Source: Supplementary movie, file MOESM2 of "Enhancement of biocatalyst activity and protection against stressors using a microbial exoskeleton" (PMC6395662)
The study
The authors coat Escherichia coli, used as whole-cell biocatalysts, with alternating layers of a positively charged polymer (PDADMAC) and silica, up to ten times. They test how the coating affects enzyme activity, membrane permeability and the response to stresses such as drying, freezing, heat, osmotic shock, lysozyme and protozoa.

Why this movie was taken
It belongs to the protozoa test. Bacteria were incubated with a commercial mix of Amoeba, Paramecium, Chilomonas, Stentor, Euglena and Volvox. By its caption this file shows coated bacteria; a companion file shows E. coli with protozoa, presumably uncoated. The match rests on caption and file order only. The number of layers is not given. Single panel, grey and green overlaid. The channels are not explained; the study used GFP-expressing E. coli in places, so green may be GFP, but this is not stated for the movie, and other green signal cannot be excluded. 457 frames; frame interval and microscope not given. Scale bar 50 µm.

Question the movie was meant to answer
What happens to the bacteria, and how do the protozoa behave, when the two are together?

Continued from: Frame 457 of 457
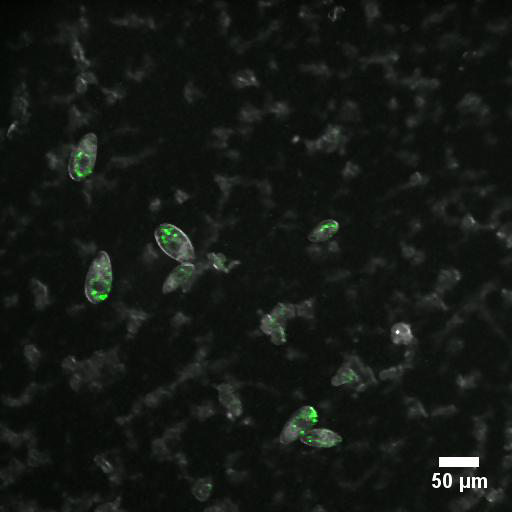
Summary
Free-swimming protozoa, probably ciliates about 40–75 µm long, moved among stationary clumps that may be *E. coli* stuck together by polymer and silica. In ciliates generally, oral cilia sweep in bacteria, which are packed into food vacuoles, acidified, digested and egested. Most grazers already held discrete fluorescent bodies at frame 1, probably food vacuoles if the signal is GFP, so feeding likely preceded filming. The eight main grazers hold about 98% of the bright signal; free bright particles are almost absent.

From frame 1 to 457 the grazers alternated forward runs, pale end first, with pivots and frequent retreats: about 35 of at least 8 µm. Reversal, turning and restart resembled *Paramecium*'s avoiding reaction, for example at frames 85–142, 121–185 and 234–285, though some restarts kept nearly the old heading. Contacts between grazers were mostly brief and at changing angles, so collision fits better than conjugation; two were still present at the end. One grazer reached a signal-bearing clump by frame 308 and backed away by 348, leaving it intact. Signal in individual grazers rose, fell or cycled as they turned, with no resolved uptake, digestion or egestion.

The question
The movie answers this partly. Protozoan behaviour is clear: the grazers stay active, steer, back away and repeatedly meet clumps and each other (frames 112, 210 and 348), with no visible paralysis or lysis.

For the bacteria, the likely reading is that many had been eaten before frame 1. The companion movie, captioned as *E. coli* scavenged by protozoa, supports this: about 240 bright particles lie free in each frame and grazers of similar size hold almost none, so plain autofluorescence is a poor explanation for the bodies here. But the contrast runs against the captions. Ingested signal belongs with scavenging, and free, uneaten particles with protection. The captions may be swapped, or the movies may differ in timing, dose or display; the pixels cannot decide. Single bacteria are not resolved here, the channel is unexplained and there is no timescale, so this movie alone cannot show that a coat protects or fails to protect.

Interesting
1. The bodies gather at the trailing end and remain bright (frames 1, 112 and 457), while most clumps carry almost no signal. GFP reportedly loses fluorescence in acidic food vacuoles (PMC4017142), so recent feeding, slow acidification or silica could each keep it bright. I am fairly sure of the pattern, unsure of the cause. Test: pulse-feed coated and uncoated GFP bacteria, blinded, with non-fluorescent controls and a vacuolar pH dye.

2. Some retreats occur without a visible obstacle (frames 121–161 and 235–257), others after frontal contact (frames 102–123 and 219–266). *Paramecium* also reverses spontaneously, and most of its contacts with pillars cause no reversal (PMC10206458). Released polymer is another possible trigger. I am confident of the backward movement, less of the mechanism. Test: high-speed imaging of cilia and calcium, with and without released PDADMAC.

3. Two of the smaller grazers carry weaker, more diffuse signal than the larger ones (frames 112, 210 and 348). They may differ in species, feeding history or growth stage. Orientation matters too: the isolated small cell's signal rises and falls two- to threefold as it turns. Confidence is low. Test: identify them by staining or sequencing, then measure volume-corrected vacuole signal in three dimensions.

